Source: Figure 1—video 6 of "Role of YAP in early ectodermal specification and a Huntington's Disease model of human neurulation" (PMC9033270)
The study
The authors grow neuruloids, self-organizing models of human neurulation, from human embryonic stem cells (RUES2) on circular micropatterns 500 µm in diameter. They ask how the Hippo pathway and its effector YAP behave in the early ectoderm, in normal cells and in cells with a Huntington's disease mutation. Colonies get three days of neural induction (SB431542 and LDN193189), then BMP4 with SB431542.

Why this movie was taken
It is a detail view of part of a wild-type colony given BMP4 on day 3 and treated with TRULI, an inhibitor of the Lats kinases that phosphorylate YAP. Other movies show wild-type colonies without TRULI. Green is YAP-GFP, endogenous YAP tagged with GFP on both alleles. The cells also carry H2B-mCherry, a nuclear marker, not shown here; video 5 shows the same portion with both channels. Single panel, live fluorescence, from 18 to 24 h after BMP4. Frame interval and scale are not given.

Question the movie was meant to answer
How are the level and the location of YAP within cells distributed across this part of the colony, and do they change over these hours, when Lats kinases are inhibited?

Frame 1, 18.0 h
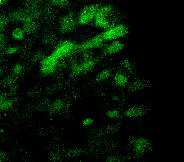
This is the edge of a neuruloid, a human embryonic ectoderm model in which BMP4 acts on neurally induced cells. In related neuruloid work, edge cells respond most strongly to BMP and become non-neural ectoderm, while the centre stays neural. YAP is a transcriptional co-activator: when Lats kinases phosphorylate it, it is held in the cytoplasm or degraded; unphosphorylated, it enters the nucleus and drives genes with TEAD factors. TRULI blocks Lats, and in confluent mammary cells it lowers YAP phosphorylation (PMC8149661), so the experiment asks whether YAP becomes high and nuclear everywhere here, or whether cells still differ.

At 18 h the cells differ strongly. A few near the colony margin carry abundant YAP-GFP, including an elongated, almost continuous row reaching inward from the edge, while many neighbours are barely above background. The H2B channel of this same portion shows nuclei throughout, so the dim areas are tissue with little YAP rather than empty space. Most compact YAP ovals coincide with nuclei, yet untreated colonies also show YAP enriched in YAP-positive nuclei, so this location alone is not evidence of Lats inhibition. In the bright row, YAP also fills narrow stretches that contain almost no H2B, so those cells hold cytoplasmic YAP too. Lats inhibition has not visibly equalized YAP across this region.

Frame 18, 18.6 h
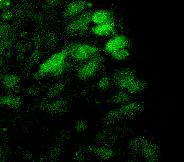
The YAP-rich cells are rearranging while staying YAP-rich, so high YAP appears to belong to particular cells and travels with them. The row reaching inward from the margin has come apart: its connection to the marginal cells first narrowed to a strand much thinner than a nucleus and is now no longer visible, leaving separate, compact cells on either side. The strand held YAP-GFP but almost no H2B, so it was cytoplasm, probably a cell process or stretched contact, though it may have moved out of focus rather than retracted. Some YAP therefore remains outside the nucleus despite Lats inhibition.

At the margin, two bright lobes now form a stacked pair of ovals. They were already distinguishable at 18 h, and the H2B channel of this portion shows an interphase nucleus in each at both times, so two neighbours have repacked rather than one cell dividing. Neighbours remain much dimmer, and their modest brightness changes could reflect movement through the focal plane. YAP shows no clear spread or nuclear shift across the region.

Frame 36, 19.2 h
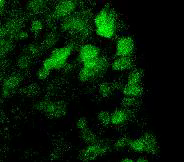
The YAP-rich cells keep changing shape and contacts within tens of minutes while remaining YAP-rich. The cell just inside the margin, flattened at 18.6 h, rounds up, looks brighter, then comes to lie against or over the cell beneath it. Its H2B stays interphase-like, so contraction or repacking explains the rounding better than preparation for mitosis. A YAP-poor neighbour beside the marginal cells does carry a plate of condensed chromosomes at 19.2 h, so cells are cycling here even where YAP-GFP is low. The elongated cell deeper in briefly extends a tapered process toward the margin, then largely loses it. That again suggests YAP in the cytoplasm as well as the nucleus, despite TRULI.

At the margin, the upper stacked lobes merge into one mass while the pair below separates more clearly. The merging weakens division as an explanation for the upper pair and favours shifting overlap. Farther along the edge, faint, stretched cells become compact and moderately brighter. They may have gained YAP, concentrated it by compacting, or moved into focus. The spread of moderate signal along the margin is new, but the interior remains mostly dim and uneven.

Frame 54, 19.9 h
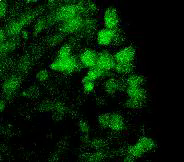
The YAP-rich cells re-form a nearly continuous row inward from the margin, so the break in the row at 18.6 h was a temporary change of contacts or focus. The inner cell rounds up, and weak signal spreads from its flank toward the marginal pair. That flank then resolves into a second bright oval filling the gap, probably a neighbour moving into the plane, although a rise in its YAP is possible. Below it, an irregular tail narrower than the ovals brightens, fitting a YAP-containing process or a squeezed cell. The deeper elongated cell becomes triangular and loses its visible link to a small, dimmer body.

At the margin, the merged upper mass elongates, then resolves into two compact bodies. Each holds an interphase nucleus and no condensed chromosomes appear between them, so separation of two overlapping cells is the better reading. Division is happening nearby instead: in an inner cell with moderate YAP, behind this margin, H2B has condensed into a metaphase-like plate.

Moderate YAP signal increases in inner cells beside this margin, while the region farther along stays dim. The pattern remains uneven despite Lats inhibition, with no clear nuclear–cytoplasmic shift.

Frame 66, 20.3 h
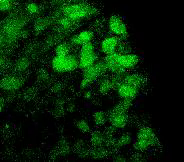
The YAP-rich cells reorganize again, so the row re-formed at 19.9 h was another short-lived arrangement. The rounded inner cell broadens, then lies as a tall column across the row's former axis, with a compact, bright body at its outer end. That body appears between two successive images, about 13 minutes on this clock, which leaves little time for new YAP-GFP, so it probably moved into the plane or is part of the elongating cell. The whole-quadrant view of the same colony implies steps nearer 30 minutes, which would weaken that argument. No condensed chromosomes mark the column itself. Behind the margin, however, the metaphase cell of 19.9 h has reached anaphase: two parallel chromosome plates lie apart, and its moderate YAP-GFP falls on both sides.

The oval that had filled the gap dims and loses definition, favouring movement through focus over a real rise in YAP. The tail below breaks up, leaving a small, fading remnant, perhaps a retracting process or cell debris. Farther along the margin, two touching ovals separate, and a weak strand links the larger to a YAP-rich edge cell, consistent with some cytoplasmic YAP. Levels remain uneven despite TRULI, with no clear nuclear–cytoplasmic shift.

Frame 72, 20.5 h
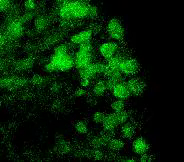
The YAP-rich cells keep their signal while changing shape, and the column across the row's former axis survives, so this arrangement outlasts the earlier ones. The compact body at its outer end flattens into an oblique wedge still touching the column. No separating pair appears, which favours a neighbour or part of the same cell over division. The deeper cell and its small lobe merge into one triangular mass with a short foot pointing away from the margin, probably a YAP-containing protrusion or an overlapping cell.

Farther along the margin, the weak strand seen at 20.3 h is replaced by a small, separate oval. It may therefore have been a cell partly out of focus, which weakens it as evidence for cytoplasmic YAP. The broad edge cell beyond becomes compact and brighter as its chromatin is condensed: irregular at 20.3 h, now a dense ball. A cell in or just leaving mitosis would round up like this, concentrating its YAP, although a dying cell is possible. Nearby, two parallel condensed plates fit an anaphase pair with moderate YAP between them.

The tail's remnant persists and contains almost no H2B, so it is a process or fragment rather than a squeezed nucleus. YAP remains uneven despite TRULI, with no clear nuclear–cytoplasmic shift.

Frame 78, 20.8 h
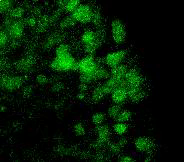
The YAP-rich inner cells change contacts again. The column noted at 20.5 h now gives way, so that arrangement was also temporary. Its signal gathers into a compact, rounded cell with a short bridge to the triangular deeper cell, whose inward-pointing foot has shortened. The wedge at the column's outer end becomes a rounded body joined to it only by a faint neck, which fits two cells pulling apart or one stretched cell. The bridge and neck, narrower than nuclei, again suggest some cytoplasmic YAP, although overlap remains possible.

At the margin, the bright outer cell loses its definition in a broad, dimmer patch with its neighbour, probably by spreading or leaving focus. Farther along, the edge cell that was compact at 20.5 h now broadens and dims, and its chromatin is no longer condensed; two decondensed nuclei lie there. Spreading as cells leave mitosis would explain the reversal better than loss of YAP. A nearby compact cell brightens where a small condensed nucleus lay at 20.5 h, possibly another recently divided cell taking YAP back into its nucleus. Part of the interior stays dim. TRULI has still not evened out YAP, and no clear nuclear–cytoplasmic shift appears.

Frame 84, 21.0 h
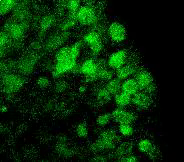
The cells at the margin stay crowded together, and the broad, dim patch of 20.8 h now resolves into at least four distinct ovals, two of them bright and touching. That supports loss of focus rather than spreading or YAP loss as the reason it looked blurred. One cell of this cluster shows condensed chromatin with YAP spread around it, as if entering mitosis. Bright and dim cells elsewhere also look brighter or sharper in one imaging step. Part of that shared change may be tissue shifting through the focal plane, but there is a slower trend beneath it: YAP-GFP along the margin is now roughly twice its 18.0 h level, while H2B there has not risen.

The YAP-rich inner cells continue to exchange contacts. The rounded cell's bridge to the deeper cell fades, and its outer neighbour separates as an elongated body, favouring two cells over one stretched cell. The deeper cell broadens and gains a blunt lobe toward that neighbour, either a protrusion or an overlapping cell. Farther along the edge, two ovals blend into one broad mass, probably by overlap.

Many interior cells remain dim, so YAP is still uneven despite TRULI. The compact ovals match nuclei, but no nuclear–cytoplasmic shift is evident.

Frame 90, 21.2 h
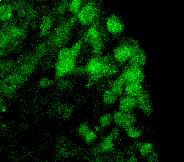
A YAP-containing cell appears to be dividing at the colony edge while its neighbours repack around it. The cluster of ovals resolved at 21.0 h becomes a more continuous file following the margin. The bright cell above it shifts outward, and moderate signal now caps its outer side. Between the bright cell and the cap, the H2B channel of this portion shows a plate of condensed chromosomes, and the cap contains no interphase nucleus. The cap is therefore best read as the cytoplasm of a cell in metaphase, whose YAP spreads through the whole cell once the nuclear envelope breaks down, rather than as a neighbour coming into focus.

The deeper YAP-rich cell narrows and loses its inward taper but keeps the lobe toward its outer neighbour, which lengthens. That persistence favours a real process over chance overlap, though no membrane marker confirms it. The rounded inner cell gains a broad, dimmer flank, so YAP may fill its cytoplasm or a dimmer cell lies beside it.

Farther along, a single oval is replaced by two touching ones, either a division or a neighbour entering the plane. Dim interior cells look more elongated but remain dim, so TRULI still leaves YAP uneven.

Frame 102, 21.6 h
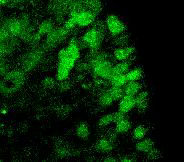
A YAP-containing inner cell is in mitosis, and its YAP has spread through the whole cell. The high-YAP inner cell first stretches into a dimmer column, then a broad, diffuse oval lies near its place, against the marginal cells. In the H2B channel of this portion, a metaphase plate crosses the middle of that oval. Nuclear envelope breakdown would release nuclear YAP into the rounded cell and make it look dimmer without any loss. In other human cells, too, YAP leaves the chromatin in mitosis (PMC7486942). Whether this is the earlier bright cell or its neighbour cannot be traced with certainty.

The deeper cell stays bright. Its lobe pinches into a distinct oval, then lies broadly against its flank, so I would correct the 21.2 h reading: an adjoining cell is now at least as likely as a process. The marginal file breaks into separate ovals, including two bright, compact ones side by side. Farther along, the paired ovals become one, which weakens division and favours overlap or focal movement.

Deeper inside, moderate signal surrounds a small dark hollow. H2B is not missing there, so a YAP-poor nucleus fits better than an empty gap, although H2B is blurred this deep. YAP remains uneven despite TRULI.

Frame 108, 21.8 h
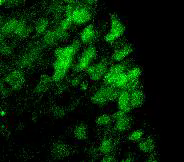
The mitotic inner cell of 21.6 h has probably divided, so its diffuse YAP was not lost. Where it lay there is no longer a chromosome plate; instead an elongated, fairly bright body lies parallel to the deeper cell, with a dimmer oval beside it, and both contain interphase nuclei. They lie roughly on either side of the former plate, as two daughters would, and YAP re-entering their nuclei would restore compact signal without new YAP-GFP. Refocusing of other cells remains possible because the cells cannot be followed between images. The haze between many cells also thins, which fits a shared shift through the focal plane.

The deeper cell remains bright, broad toward the margin and tapered inward. An isolated edge cell bends and extends a short inward foot. Beside it, H2B reveals a YAP-poor cell in metaphase, so the edge cell is probably moulded around a rounded, dividing neighbour. The paired marginal cells blend into a broader bright cluster.

Deeper inside, the dark hollow now borders a filled oval but still contains H2B, so a YAP-poor nucleus remains more likely than a gap. TRULI still leaves many interior cells dim, with no clear nuclear–cytoplasmic shift.

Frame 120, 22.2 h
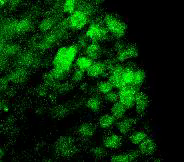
The YAP-rich inner cells become more compact, and their YAP-GFP again changes more in distribution than in evident amount. The elongated body beside the deeper cell gives way to a bright, flattened oval at its inner end, which then rounds up, while a dim oval occupies its former outer end. Either one cell contracted or two overlapping cells separated. The rounding cell has an interphase nucleus, so it is not in mitosis now; a cell tightening again after the division nearby is possible. The deeper cell also shortens and brightens, leaving only a weak inward tail, which fits contraction concentrating existing YAP or better focus.

The isolated edge cell loses its inward foot within one imaging step, just as the chromosome plate of the YAP-poor cell beside it disappears. That fits a cell relaxing once its rounded neighbour has divided, although the neighbour may simply have left the plane. Behind the crowded margin, a broad, moderate patch is replaced by small, separate ovals, so it probably contained several overlapping or defocused cells. These ovals coincide with H2B, so much of their YAP is nuclear.

Interior cells remain dimmer, though diffuse signal rises in some; TRULI still has not equalized YAP.

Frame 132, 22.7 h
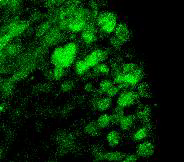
The YAP-rich inner cells link up again as a short chain, and the rounding noted at 22.2 h now looks less like preparation for mitosis. The rounded cell stays compact at first, then a bright, elongated body pointing toward the margin takes its place, touching a neighbour at its inner end. That neighbour was already present as a dim oval, so its brightening does not indicate a new daughter. It more likely condensed or came into focus. The deeper cell becomes heart-shaped with a narrow inward foot, favouring two closely packed cells, or one cell with a YAP-containing process.

At the margin, the crowded cluster loosens into a flattened bright body and a separate oval. A dim edge cell seems to slide along the border to join its outer neighbour, leaving a gap. Separated ovals with dark surroundings fit nuclear YAP, pending H2B.

Deeper inside, some cells form brighter, aligned streaks, perhaps stretched cells with cytoplasmic YAP or a focal shift. Others stay dim, so YAP remains uneven despite TRULI.

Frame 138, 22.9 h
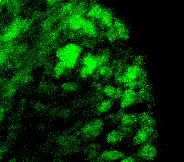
The YAP-rich inner cells draw together again while keeping their YAP-GFP, so the chain of 22.7 h was another brief arrangement. Its elongated member shortens into a broad, bright body overlapping or merging with its inner neighbour, and only weak signal remains where its outer end lay. The deeper cell loses the cleft of its heart shape but keeps its inward foot. Contraction of one cell or closer overlap of two would both fit; the foot's persistence suggests a stable process or an attached neighbour rather than a passing focal effect.

Toward the nearby edge, two separate bodies join into an oblique band, and a rounded edge cell is replaced by an elongated form along the border. Farther along, two small ovals give way to one larger oval, probably through overlap or refocusing, while a dark gap opens between marginal cells. Beneath these quick rearrangements, diffuse YAP-GFP in the interior behind the bright edge cells has reached about twice its 18.0 h level, while the adjoining sector remains dim; H2B is alike in both. Under TRULI, then, YAP rises slowly and by region, without a clear change of location.

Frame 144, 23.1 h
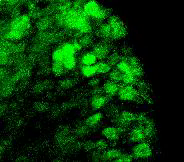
The YAP-rich cell or pair nearest the margin resolves into two compact ovals of similar size and brightness, separated by a narrow dark cleft. Sister cells would share the YAP-GFP of their mother, but here the H2B channel of this portion shows no chromosome plate at 22.9 or 23.1 h, and the upper nucleus is clearly richer in H2B than the lower. Two cells also appeared to converge here at 22.9 h, so the separation of neighbours is the better reading, although a division falling between images cannot be excluded. The dimmer neighbour against the lower oval was already present.

The deeper bright mass regains a cleft, its inward foot widens into a dimmer block, and a small knob appears toward the margin. This favours several packed cells, so the foot I called a possible stable process is now more likely a neighbour, though the knob could be a short protrusion.

Farther along, the larger oval from 22.9 h gives way to a small, tapered one beside dim signal, supporting overlap or refocusing. The gap between marginal cells persists, suggesting a real separation. TRULI still leaves YAP uneven, with no clear nuclear–cytoplasmic shift.

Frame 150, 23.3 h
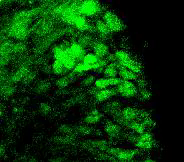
The YAP-rich inner cells pull closer together, and several nearby cells stretch while keeping their YAP-GFP. The lower oval of the 23.1 h pair flattens into a thin wedge reaching toward the deeper mass, while the upper oval stays round and now touches it. This divergence neither rules out sister cells nor supports division, so two independently shaped neighbours remain at least as likely. The wedge's narrow end suggests some cytoplasmic YAP, though a squeezed nucleus could look similar. I would correct the 23.1 h reading of the knob: it is now a broad lobe, more likely an adjoining cell than a short protrusion.

Behind the margin, two rounded bodies give way to parallel, elongated ones pointing toward the edge, and the crowded edge cluster resolves into a band along the border and a separate oval. The nuclei of the elongated cells are drawn out too, so local tension or crowding really deforms them. A narrowed gap persists between marginal cells. The interior is now clearly split: diffuse YAP-GFP behind the bright edge is more than twice its 18.0 h level, while the sector beside it stays dim. TRULI still leaves YAP uneven, with no clear nuclear–cytoplasmic shift.

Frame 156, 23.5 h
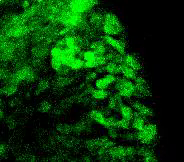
The YAP-rich inner cells exchange contacts again while staying bright, and the wedge of 23.3 h does not last. A short block now sits beneath the upper oval, and a separate lobe joins the deeper mass where the wedge's narrow end lay. The wedge may therefore have been two overlapping cells, which weakens it as evidence for cytoplasmic YAP and for sister cells. The deeper mass opens into lobes around dimmer hollows. H2B is as strong in these hollows as in the lobes, so YAP-poor nuclei among YAP-rich cells explain them better than gaps: very different YAP levels persist in direct contact.

Behind the margin, the two stretched cells shorten into compact ovals, so their elongation was brief. At the edge, the band is replaced by two ovals, and a slender body lies along a formerly dim stretch of border, either shifted there or newly in focus. Farther along, elongated cells now curve around a dark space that holds both a narrow gap and part of a YAP-poor nucleus. Many interior cells in the dim sector remain so: TRULI still leaves YAP uneven, without a clear nuclear–cytoplasmic shift.

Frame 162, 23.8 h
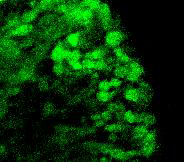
The deeper YAP-rich mass comes apart into several bodies, supporting the reading that it was a group of packed cells. Its outer lobe stands alone as a compact, bright oval, and the rest divides into a bright oval, a dimmer one beneath it and an irregular body toward the margin. Hollows that remain inside the group still contain H2B, so they are more likely YAP-poor nuclei wedged among the bright cells than empty gaps. The bright block nearer the margin gives way to two parallel, dimmer bodies, probably by spreading or refocusing, though some YAP loss is possible.

Several edge cells shift together along the border, suggesting shared tissue movement or stage drift. The cells curving around the dark space resolve into small ovals, while farther along a continuous streak now reaches the edge, either stretched cells or aligned neighbours.

Approaching 24 h, compact ovals coincide with nuclei, so much of the YAP is nuclear, while the brightest cells also hold YAP beyond their nuclei. The interior sector away from the bright edge remains dim, so Lats inhibition has not equalized YAP or produced a clear localization shift.

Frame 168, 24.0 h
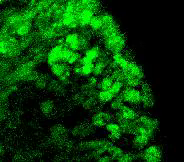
The YAP-rich inner cells recondense, which makes the YAP loss I considered at 23.8 h unlikely. The two parallel, dimmer bodies give way to a bright, two-lobed column lying across their former direction, with a dimmer oval alongside. Contraction, overlap or refocusing in one imaging step fits better than new YAP. The lobes could be sister cells, but two bodies were already there. The deeper cells partly regroup into an oblique mass, while their separate outer neighbour stays compact and bright.

At the margin, a rounded cell is replaced by a broader band along the border. H2B shows a metaphase plate there, with YAP-GFP filling the cell on both sides of it, so this YAP-rich cell is dividing and its YAP has spread from the nucleus. Farther along, the streak no longer reaches the edge, favouring aligned neighbours over one stretched cell. A small YAP ring surrounds a bright spot of H2B, probably condensed chromatin or debris from a dying cell.

By 24 h, YAP-GFP along the margin is about 2.7 times its 18.0 h level while H2B there is unchanged, so YAP has risen steadily beneath the rearrangements. Diffuse YAP has risen similarly in one interior sector; the other stays low. Location shows no sustained change.

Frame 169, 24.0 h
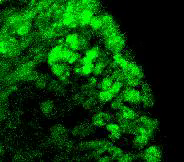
The YAP-GFP cells show no visible change: every cell near the margin and in the interior keeps its shape, contacts and brightness. This is the same 24.0 h image, so the stillness does not show that the rearrangements have stopped or that the two-lobed inner cell or pair has become stable.

The dim sector of the interior still contains a lone, faint oval. It overlies an H2B-positive nucleus and has almost no signal around it, so this cell has a little YAP, mostly nuclear: low total YAP and nuclear YAP can go together under TRULI. The dark surroundings are full of H2B, about as much as in the neighbouring sector where YAP-GFP has risen. They are therefore neither cell-free nor simply outside the plane, but tissue in which YAP-GFP is low, although the blurred H2B this deep means part of its signal may come from other planes. Blocking Lats has not been enough to raise YAP in these cells.

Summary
YAP is a transcriptional co-activator that Lats kinases keep out of the nucleus; TRULI blocks Lats, so YAP should be freer to enter nuclei and act with TEAD factors. In related neuruloid work, BMP4 turns edge cells into non-neural ectoderm. At 18.0 h, a few cells near the margin, including a row reaching inward, hold abundant YAP-GFP, while most others are dim. From 18.6 h the row breaks and re-forms, and YAP-rich cells regroup between images.

Beneath this, YAP-GFP rises steadily: about 2.7-fold along the margin by 24.0 h, with H2B unchanged there, so more cells or thicker tissue in focus is unlikely to explain it. Diffuse signal rises similarly in one interior sector and stays low in the next, although nuclei fill both. H2B of the same portion shows chromosome plates in YAP-rich and YAP-poor cells (19.2, 19.9, 21.2, 21.6, 21.8, 24.0 h). In YAP-containing cells at metaphase, clearest at 21.6 and 24.0 h, YAP spreads through the cell. Many other apparent divisions were neighbours moving apart.

The time scale is uncertain: these 29 images match the last 29 of 48 in the whole-quadrant movie, labelled 0–24 h, so steps may be 30 rather than 13 minutes.

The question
YAP is unevenly distributed, and its level changes more than its location. It is highest at or just inside the margin and lowest in part of the interior (18.0, 24.0 h). Nuclei clearly positive for YAP near the edge rise from roughly a quarter early to nearly nine in ten late, so this band becomes more even. YAP is about twice as strong in positive nuclei as around them throughout, without a sustained shift, and the brightest cells also contain cytoplasmic YAP. The untreated colony also brightens at its edge and enriches YAP in nuclei, so neither is specific to TRULI; fewer than half its edge nuclei are clearly positive at the end. That fits more YAP under TRULI, but it is one colony each, with display settings unknown.

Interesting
1. YAP rises at the edge with or without TRULI, yet one interior sector stays low when Lats is blocked (24.0 h). BMP response, fate or mechanics may set how much YAP is made or kept, with Lats modifying it. The pattern is fairly certain, its cause is not. Test: H2B-normalized YAP, phospho-YAP, YAP mRNA and SOX2/TFAP2A in replicate colonies with and without TRULI.

2. Dividing cells release YAP from the nucleus and appear to regain it afterwards (21.6, 21.8 h). In other human cells YAP target genes fire as cells exit mitosis (PMC7486942), so divisions could pulse YAP activity here. The spread is well supported; the daughters' re-entry is less so. Test: imaging every 2–3 minutes with a YAP-target reporter.

3. Very bright and dim cells stay in direct contact, and YAP-rich cells just inside the margin regroup without dispersing (18.0, 21.8, 23.5 h). They may adhere preferentially or share a crowded niche. Confidence is low to moderate, because identities were not traced. Test: 3D tracking with a membrane marker, and mosaics mixing YAP-high and YAP-low cells.

